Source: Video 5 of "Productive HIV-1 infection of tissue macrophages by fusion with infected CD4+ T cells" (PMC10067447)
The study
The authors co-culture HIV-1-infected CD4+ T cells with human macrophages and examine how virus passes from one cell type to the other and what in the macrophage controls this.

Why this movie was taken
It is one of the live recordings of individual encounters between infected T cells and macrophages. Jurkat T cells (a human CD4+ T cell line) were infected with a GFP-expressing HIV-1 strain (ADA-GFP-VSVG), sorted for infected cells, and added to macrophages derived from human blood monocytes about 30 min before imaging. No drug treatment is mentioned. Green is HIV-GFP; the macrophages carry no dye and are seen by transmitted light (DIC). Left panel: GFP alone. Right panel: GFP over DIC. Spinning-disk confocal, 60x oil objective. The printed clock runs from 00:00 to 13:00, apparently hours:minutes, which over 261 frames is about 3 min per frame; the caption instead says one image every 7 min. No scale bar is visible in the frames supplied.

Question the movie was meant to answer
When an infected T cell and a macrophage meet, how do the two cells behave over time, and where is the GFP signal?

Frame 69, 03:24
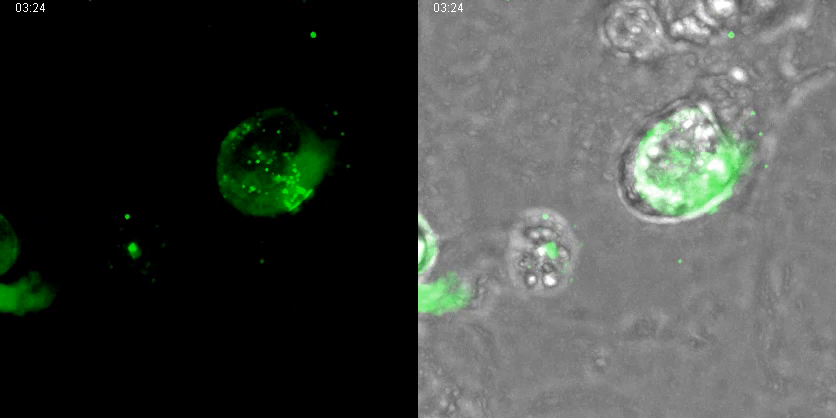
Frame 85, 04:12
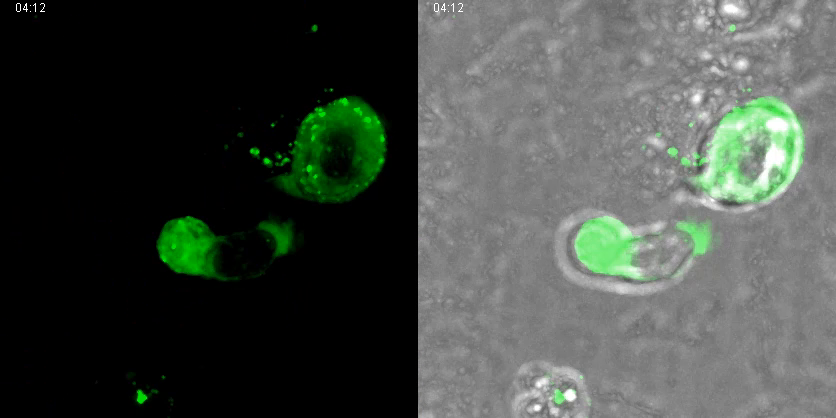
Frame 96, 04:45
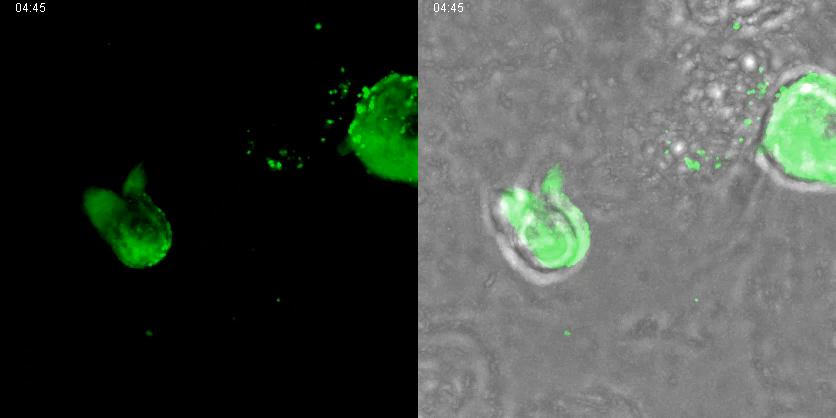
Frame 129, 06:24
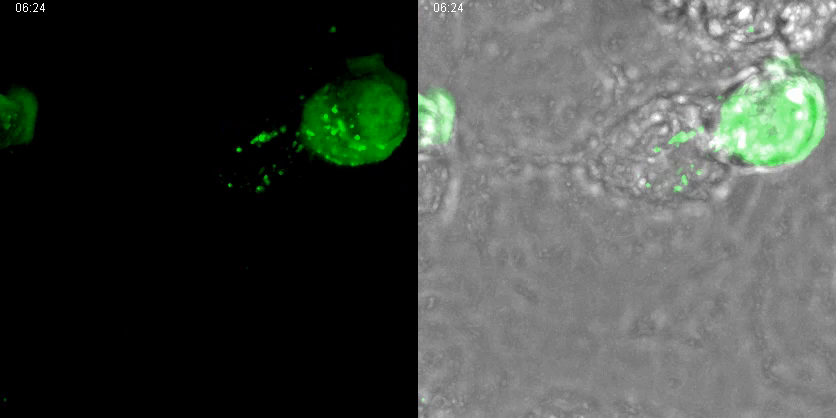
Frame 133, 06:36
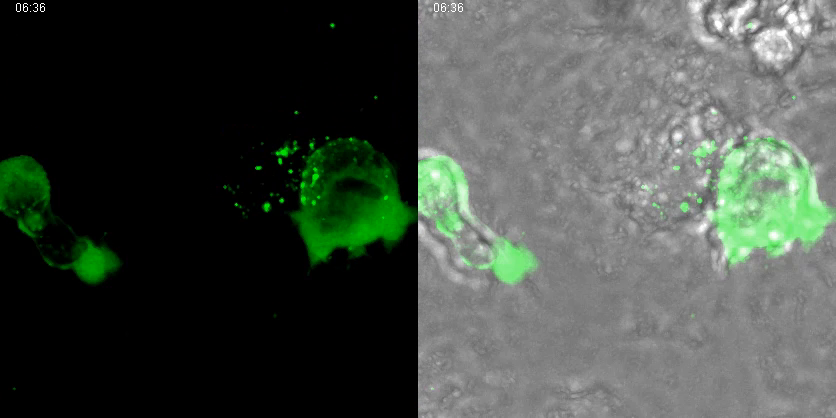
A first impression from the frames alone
A retracting rear process hands a clump of virus-associated puncta to the macrophage, with no stable synapse. Seen: at 05:18 a tapering pole crowded with puncta points at the macrophage. At 05:21-05:24 it is a thin GFP-filled process ending in a bright clump, and by 05:27 the process is gone and the clump stays on the macrophage as a new row of puncta. Known: Gag concentrates in T-cell uropods, and migrating infected T cells can leave Gag-positive trails. Inference: transfer here could be mechanical, by breakage or tip-shedding of a uropod tether as the T cell pulls away, so delivery would happen at departure and not during held contact. The clump could be bundled particles or T-cell membrane still enclosing Gag, which would differ in infectivity and receptor need.

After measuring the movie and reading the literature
Infected T cell leaves virus clump on macrophage
Once in a 13-hour movie, an HIV-infected T cell touching a macrophage drew back from a short, virus-studded strand and a bright clump stayed behind, but the cell remained next to the macrophage and part of the clump was already there.

What could not be tested comes first: there is no membrane dye, no uropod marker, no inhibitor and only 3-min frames, so neither the cause of the release nor the nature of the clump can be known. The one general prediction that could be tested, more signal when the T cell moves away, failed (Spearman -0.11, p=0.23, 131 frame pairs), although weak registration makes that null soft.

An infected Jurkat cell rests against a macrophage for most of the movie while green puncta gather on the macrophage. The first reader's moment is real. A puncta-rich pole faces the macrophage at frames 105-107. At 108-109 a beaded strand reaches about 30 px beyond the cell body; at 110 it is gone and a clump is separate. In a window fixed to the macrophage, off-cell signal goes from 14,861 at frame 107 to 33,222 at 109, then settles near 22,000-26,000. A reference punctum and a second bank stay level over the release, and the window was not covered by the cell from frame 107. Mean signal before and after rises about 1.5 to 2.2 fold in all nine settings tried.

Three results narrow it. Two puncta already lay where the strand ended, so the patch is extended, not founded. About a third of the peak is lost soon after, leaving a gain of roughly two puncta. And the event is single: among 15 candidate episodes, 9 viewed, only this one shows release with a clump left behind. Video 4 shows none.

The wider inference fails. The cell moves off by about 25 px and is back at the same distance by frame 117; it does not depart, and the authors describe contact that can exceed 10 h. A large patch is seen at frame 80 where the cell had been lying, which fits delivery during held contact at least as well.

My best reading, about 50%, is that a strand between a puncta-rich pole and an existing patch stretched and let go. The main rival, 33%, is that the cell was tugging on particles already delivered.

The source paper reports puncta build-up in this movie, not the strand; Figs 4A-F, 6 and S1 do not show it either. The nearest work already shows infected T cells leaving Gag puncta on target cells while moving off, and Gag-rich uropods as contact sites. What is left as new is one example on a macrophage.

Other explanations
1) Particles already delivered during held contact; the T cell tugs on them, and part of the apparent strand is a chain of existing puncta against the cell edge (33%). For: two puncta at the tip position at frame 107; a patch of many puncta seen at frame 80 where the cell lay in frames 74-79; similar bead rows touch the edge at frames 129-130. Against: the local signal rises in an area 0% masked from frame 107 in all nine settings.
2) Macrophage pulls or nibbles at the pole, trogocytosis (10%). For: the clump moves about 20 px into the patch at frame 110. Against: the T cell moves away in the same interval. Not separable without a membrane dye.
3) Projection, focus or uncovering artefact (6%). For: z handling is not stated in the passages read, the signal peak is partly transient, and 8-bit puncta are near their ceiling of about 217. Against: steady reference and lower bank.
4) Capture of free particles (about 1%): does not explain the connected strand.

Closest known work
Nearest: PMC4690882 (Symeonides 2015; opened). Gag-iGFP-infected T cells and small syncytia leave Gag puncta on target cells in motile contacts; one syncytium drags a target, drops it while migrating away and leaves puncta on it; migrating cells leave trails of puncta. Same: puncta left on a target as an infected cell moves. Different: T-cell targets in gel; no thin strand in the passages read. Left as new here: the same kind of deposit on a macrophage, with a visible strand, n=1.
PMC2965768 (Llewellyn 2010; passages): Gag-rich uropods form contacts; a myosin light chain kinase inhibitor lowers transfer. T cell-T cell; strand shedding not found in the passages read.
PMC4271767 (passages): engulfment of whole infected T cells; a different event.
PMC7290394 and PMC6867896, passages: nanotubes, phagocytosis, fusion; no retraction deposit found.
PMC7173963 (passages): reporter identity only.
PMC9786993 (abstract opening only): migrasomes on retraction fibres, a general analogue.

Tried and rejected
Whole-field puncta signal: includes other cells, not used. Gain against retraction over 131 frame pairs: null, weak registration; it does recover the focal step, but some larger gains may be registration errors or body protrusions (e.g. frame 212). Event search: 15 episodes at 22 px, 9 viewed, no second example; the detector often joins existing puncta to the cell edge, so its counts are not counts of tethers. Video 4 clump: no connected strand. Frames 79-80: deposit uncovered, time of delivery unseen.

